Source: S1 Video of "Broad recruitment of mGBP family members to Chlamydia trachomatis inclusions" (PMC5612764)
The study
The authors compare members of the mouse guanylate binding protein family (mGBPs, interferon-induced GTPases) in fibroblasts infected with the bacterium Chlamydia trachomatis, which grows inside a vacuole called the inclusion, or with the parasite Toxoplasma gondii. They ask where each mGBP is found relative to the pathogen compartment.

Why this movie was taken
The other images are of fixed cells, and fixation can displace material around inclusions, so living cells were filmed. NIH 3T3 mouse fibroblasts stably express mCherry-tagged mGBP9 (red). They were infected with C. trachomatis L2 carrying a GFP plasmid (SW2::GFP; bacterial signal presumably shown in green) and given IFNγ at 3 h post infection (p.i.). Single-panel confocal movie, 37°C. The caption says the video starts at 6 h 40 min p.i.; the printed clock runs from 0:00:00 to 9:45:06, apparently h:mm:ss from the start of the video. The caption gives one image every 10 min, but clock and frame count suggest about 3 min; this is unsure. Scale bar 5 µm.

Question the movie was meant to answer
Where is mGBP9 in living infected cells, and does its distribution relative to the bacteria change over time?

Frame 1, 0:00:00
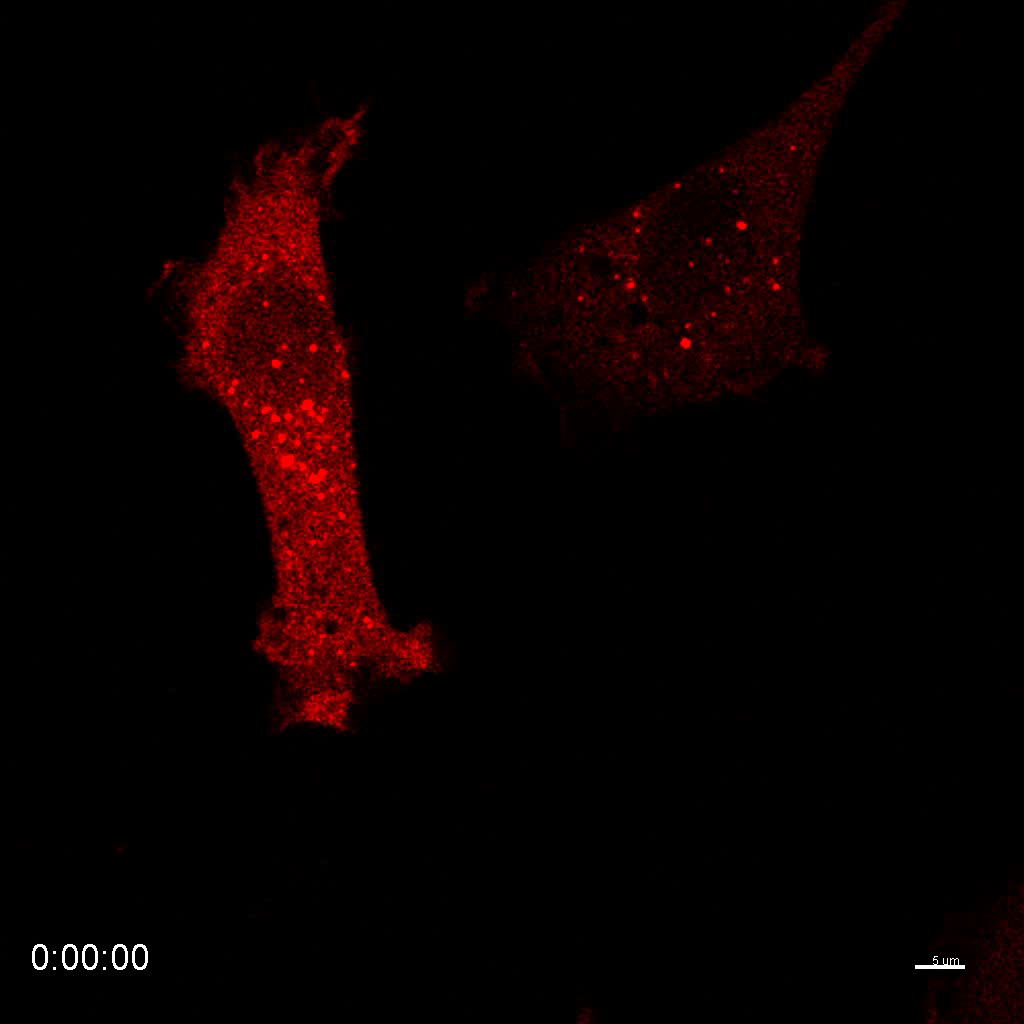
The system is a contest between mouse fibroblasts and *C. trachomatis*. The bacterium enters as a small infectious form, stays inside a membrane-bound inclusion and converts there to a dividing form. IFNγ induces host GTPases, including GBPs, which in other work bind GTP, assemble on membranes and can target pathogen vacuoles. mCherry-mGBP9 is stably expressed here, so its presence alone does not report IFNγ induction; the informative readout is where it goes. The movie asks whether it gathers at inclusions, stays away or redistributes as they grow.

By the caption, infection is 6 h 40 min old and IFNγ has acted for about 3 h 40 min. mGBP9 is in two pools: a diffuse, probably cytosolic one that fills the cells out to their ruffled edges and is weaker over the probable nucleus, and discrete puncta up to about 1 µm, clustered beside the nucleus in the elongated cell. These may be vesicle-associated GBP or protein assemblies. Its neighbour expresses less but also has puncta, so high expression alone does not explain them.

No bacterial GFP is detectable, perhaps because the bacteria are still few, dim or out of the focal plane. Small mGBP9-free holes could be vacuoles, lipid droplets or young inclusions; none has a clear mGBP9 rim. Infection of these cells therefore remains to be shown.

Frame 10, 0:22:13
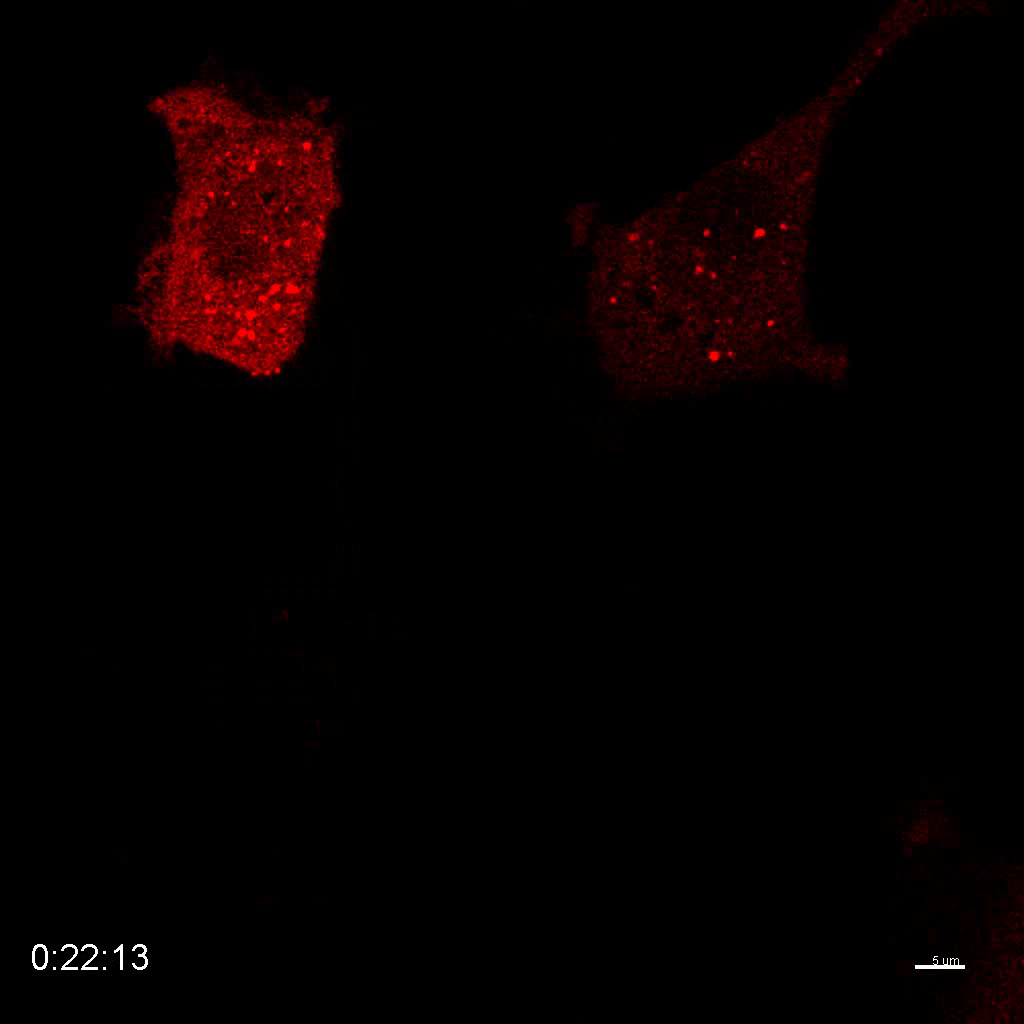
The brighter fibroblast moves by releasing its trailing end. It first stretches slightly and spreads a ruffled front, then withdraws a tail of more than 30 µm, shortening from about 65 to 29 µm. Faint remnants along the old path may be retraction fibres. Adhesion release and actomyosin contraction probably drive this, as in other migrating fibroblasts; stress from infection or imaging is possible, but the cell keeps an active front. Images are held unchanged between updates roughly 10 min apart, supporting the caption's interval, so the withdrawal may have been slower than the clock suggests.

The mGBP9 puncta travel with the nucleus and stay clustered on its rear side, so they probably belong to the perinuclear cytoplasm rather than to adhesions. The stronger diffuse signal around them probably reflects a shorter, thicker cell rather than new protein. The neighbour draws in one edge and keeps its large punctum. With no bacterial GFP and no mGBP9 rim, this redistribution is explained by cell movement, without evidence of targeting.

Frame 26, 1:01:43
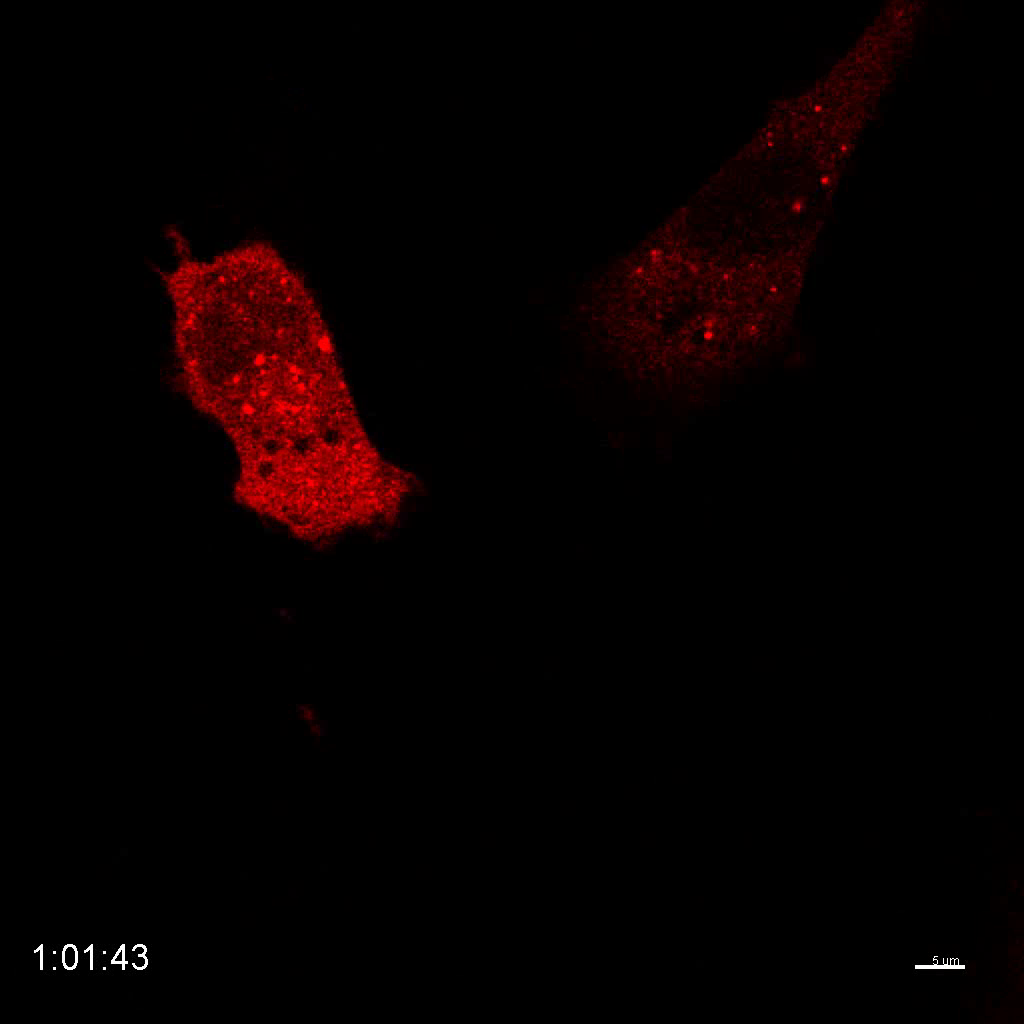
The brighter fibroblast reverses its direction of travel. It pushes a new protrusion back toward its former tail side, and the two ends compete: the old front draws in, spreads again with ruffles near 0:54, then collapses as the new end broadens. The leading edge gains roughly 16 µm in 40 min. Rac-driven actin growth at the new front and contraction at the old one probably underlie the switch, as in other fibroblasts.

The mGBP9 puncta stay on the same side of the nucleus, so the reversal now places them ahead of it. This supports a perinuclear compartment or assembly, perhaps near the Golgi or centrosome. Several mGBP9-free holes, about 1.5-2 µm wide, become distinct between them and the new front. Macropinosomes from ruffling, other vacuoles or young inclusions could all exclude mGBP9; without bacterial GFP they cannot be identified, and none has an mGBP9 rim.

The neighbour narrows and draws in its broad end but keeps its puncta and small holes. Neither cell shows targeting.

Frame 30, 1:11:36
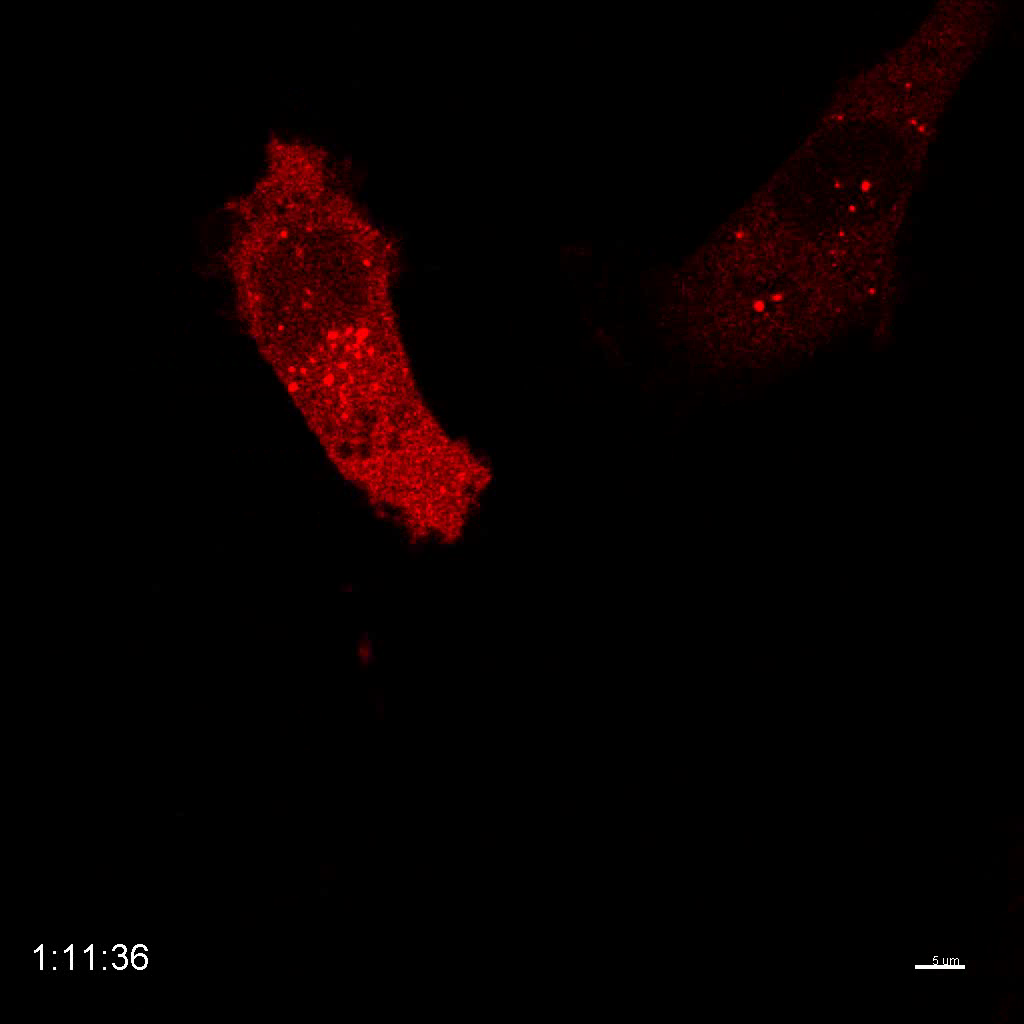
The brighter fibroblast has not committed to its reversal: it now protrudes at both ends, so the switch I described earlier was incomplete. The collapsed old front re-extends a ruffled lobe beyond the nucleus while the opposite end also advances and narrows, stretching the cell from about 31 to 43 µm. Retraction remnants shift along with both cells, so some apparent travel is stage drift, but drift cannot lengthen a cell. Two active actin-driven fronts probably pull against each other, as in other unpolarised fibroblasts.

mGBP9 puncta keep their place beside the nucleus as the cell stretches, further supporting a perinuclear compartment or assembly. They look sharper and more numerous, but a slight change in focal plane could explain this as readily as new assembly. The mGBP9-free holes persist less distinctly, still without rims. The neighbour's puncta also rearrange, some now overlying or lying beside its nucleus. Still without bacterial GFP, at about 7 h 50 min p.i., there is no sign of targeting.

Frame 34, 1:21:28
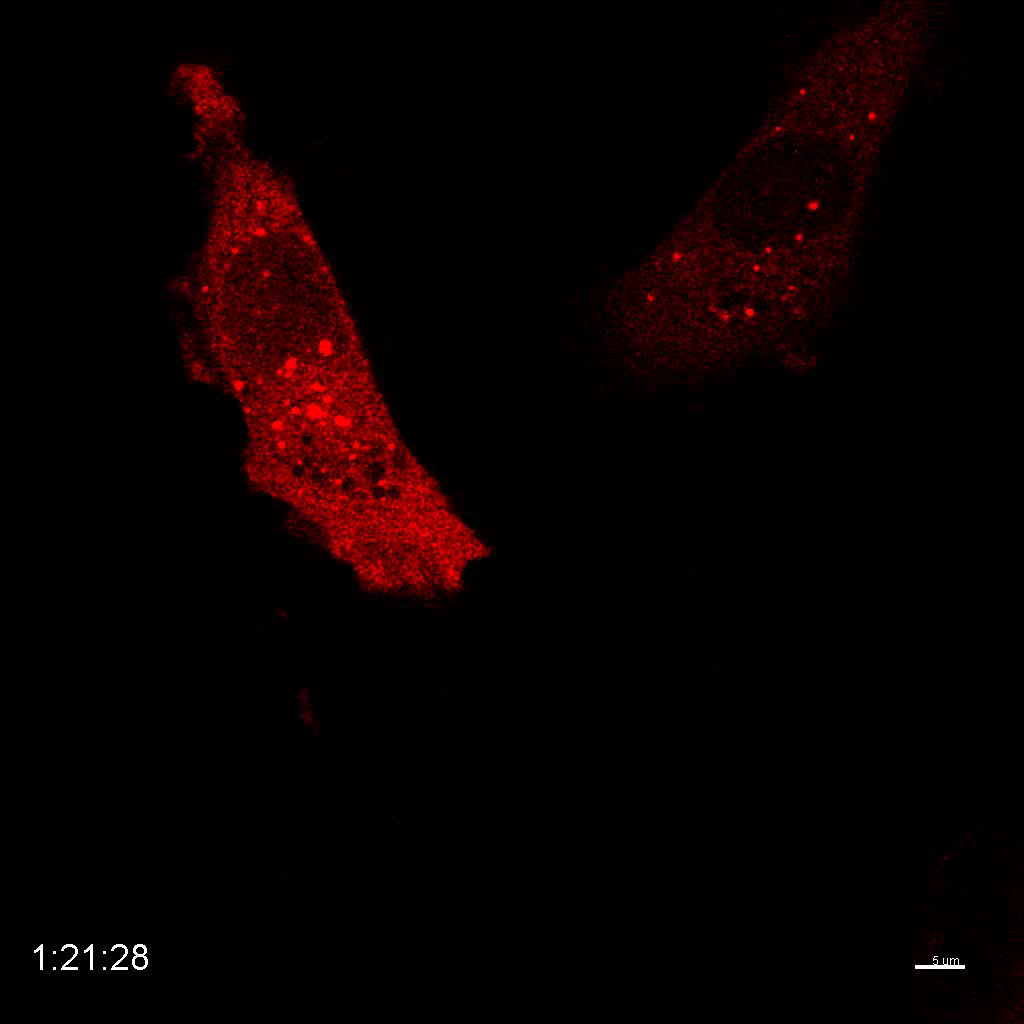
The brighter fibroblast keeps pulling itself in two directions, lengthening from about 43 to 58 µm. Beyond the stage drift shown by the retraction remnants, the end on the puncta side advances roughly 7 µm and stays broad. The opposite end reaches about 10 µm further as a thin process with a thicker tip. Both ends are therefore protruding, probably with actin growth beating contraction for now, while the nucleus barely moves.

The mGBP9 puncta spread from a tight juxtanuclear cluster into the cytoplasm ahead, and several look larger. Stretching could disperse them, and clustering, fusion or a focus change could enlarge them. More mGBP9-free holes, about 1-1.5 µm wide, are distinct there, with small puncta lying among them. In the neighbour, puncta also border an irregular mGBP9-free area. These contacts are worth following, but crowding could produce them, and no hole has a continuous rim. Without bacterial GFP at about 8 h p.i., they cannot be called inclusions or targeting.

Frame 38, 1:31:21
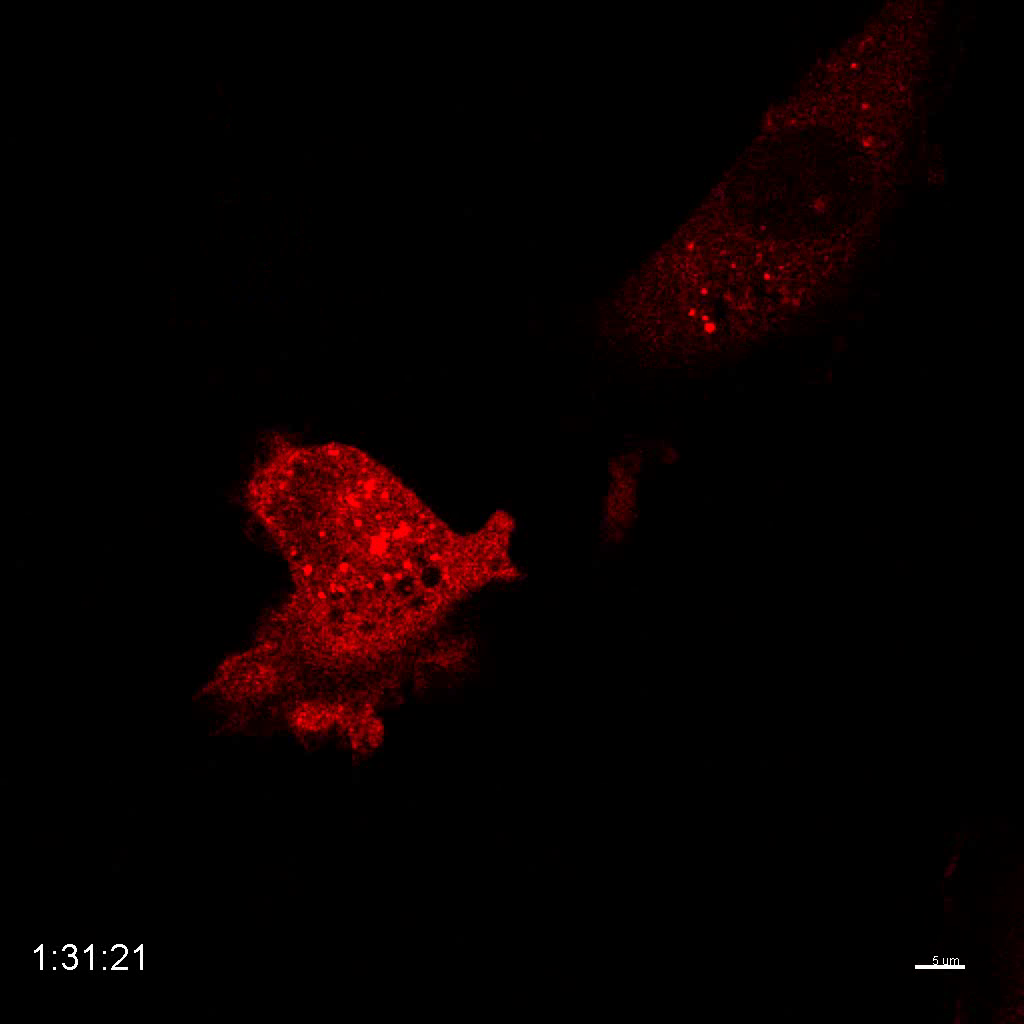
The tug-of-war in the brighter fibroblast resolves toward the puncta side. The thin opposite process is gone and that end has withdrawn by nearly 40 µm, while the nucleus has moved roughly 20 µm and now sits at the rear. The leading side gains about 15 µm as a broad, ruffled, lobed lamella plus a short side process. The neighbour's nucleus shifts only about 2 µm, so this is not stage drift. Adhesion release at the losing end, with actomyosin contraction pulling the body forward, would explain so large a change within one roughly 10 min imaging interval.

The mGBP9 puncta stay ahead of the nucleus but crowd together, the largest cluster now about 2 µm across; compaction, fusion or focus could each contribute. The mGBP9-free holes lie just beyond, one now round and about 2 µm wide, with puncta nearby but no continuous rim. In the neighbour, puncta rearrange near its holes. Without bacterial GFP at about 8 h 10 min p.i., the holes' identity stays open and targeting is not shown.

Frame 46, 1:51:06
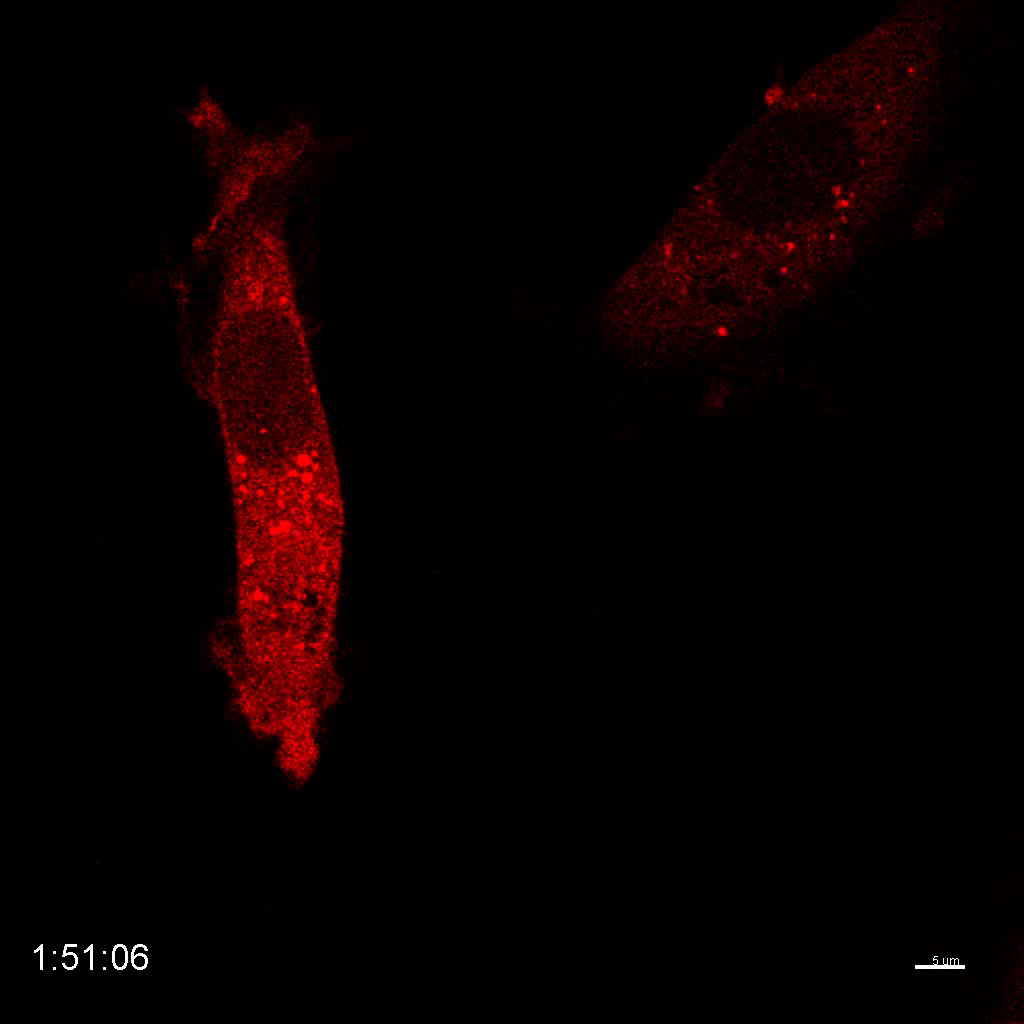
The brighter fibroblast reopens its tug-of-war, so my note that it had resolved toward the puncta side was premature. The end that had withdrawn sends out a new process by 1:41, which then lengthens further and forks at its tip. The opposite lamella narrows and its side process is gone by 1:51. The cell stretches from about 32 to 67 µm and becomes a spindle about 10 µm wide, while its nucleus shifts roughly 10 µm toward the new process. Renewed actin protrusion there, with adhesion loss along the flanks, probably explains this better than stage drift, since the neighbour's nucleus moves only about 2 µm.

The mGBP9 puncta remain on the same side of the nucleus but spread along the cytoplasm, and the large cluster loosens, so it was probably at least partly crowding. Fewer mGBP9-free holes are distinct; they may have shrunk, fused or left the focal plane. The neighbour's puncta keep rearranging around persistent holes. At about 8 h 30 min p.i. there is still no rim or bacterial GFP, and therefore no evidence of targeting.

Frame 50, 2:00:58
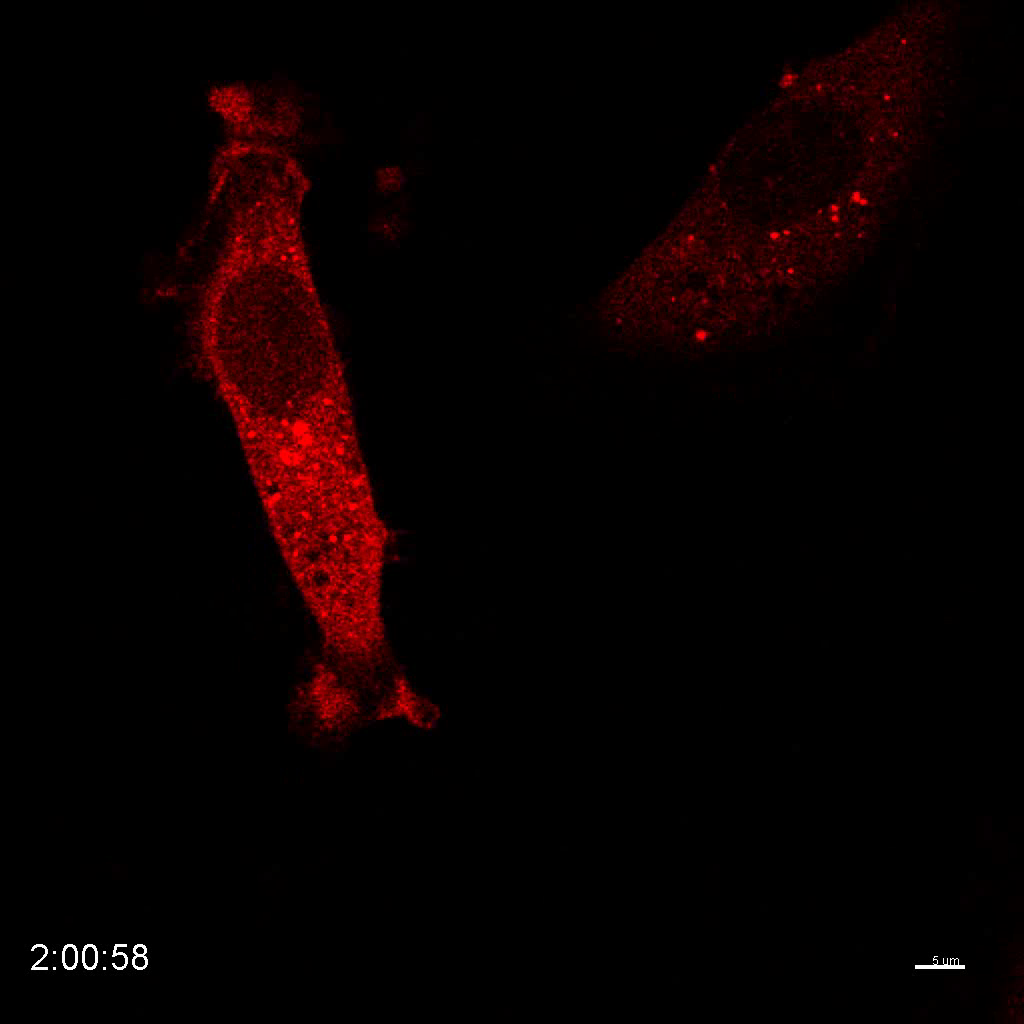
The brighter fibroblast stays bipolar, with both ends remodelling and neither winning. Its length barely changes, at roughly 66-70 µm. On the nuclear side the fork is replaced by a broader end with a curved, ridge-like edge, probably a ruffle, and a lobe beyond it. The opposite end swings sideways toward the neighbour, draws in slightly and splits into two lobes beyond a thin, dim neck. The nucleus moves about 5 µm toward the ruffled end and looks broader, against about 1 µm in the neighbour. New actin protrusions with shifting adhesions probably redirect the pull, as before.

The largest mGBP9 puncta regroup against the nucleus in clusters about 2 µm across, so the earlier loosening was reversible; crowding, fusion or focus could each contribute. mGBP9-free holes of about 1-1.5 µm are again distinct further out, with puncta nearby but no rims. The neighbour's puncta shift modestly. With no bacterial GFP at about 8 h 40 min p.i., neither cell shows targeting.

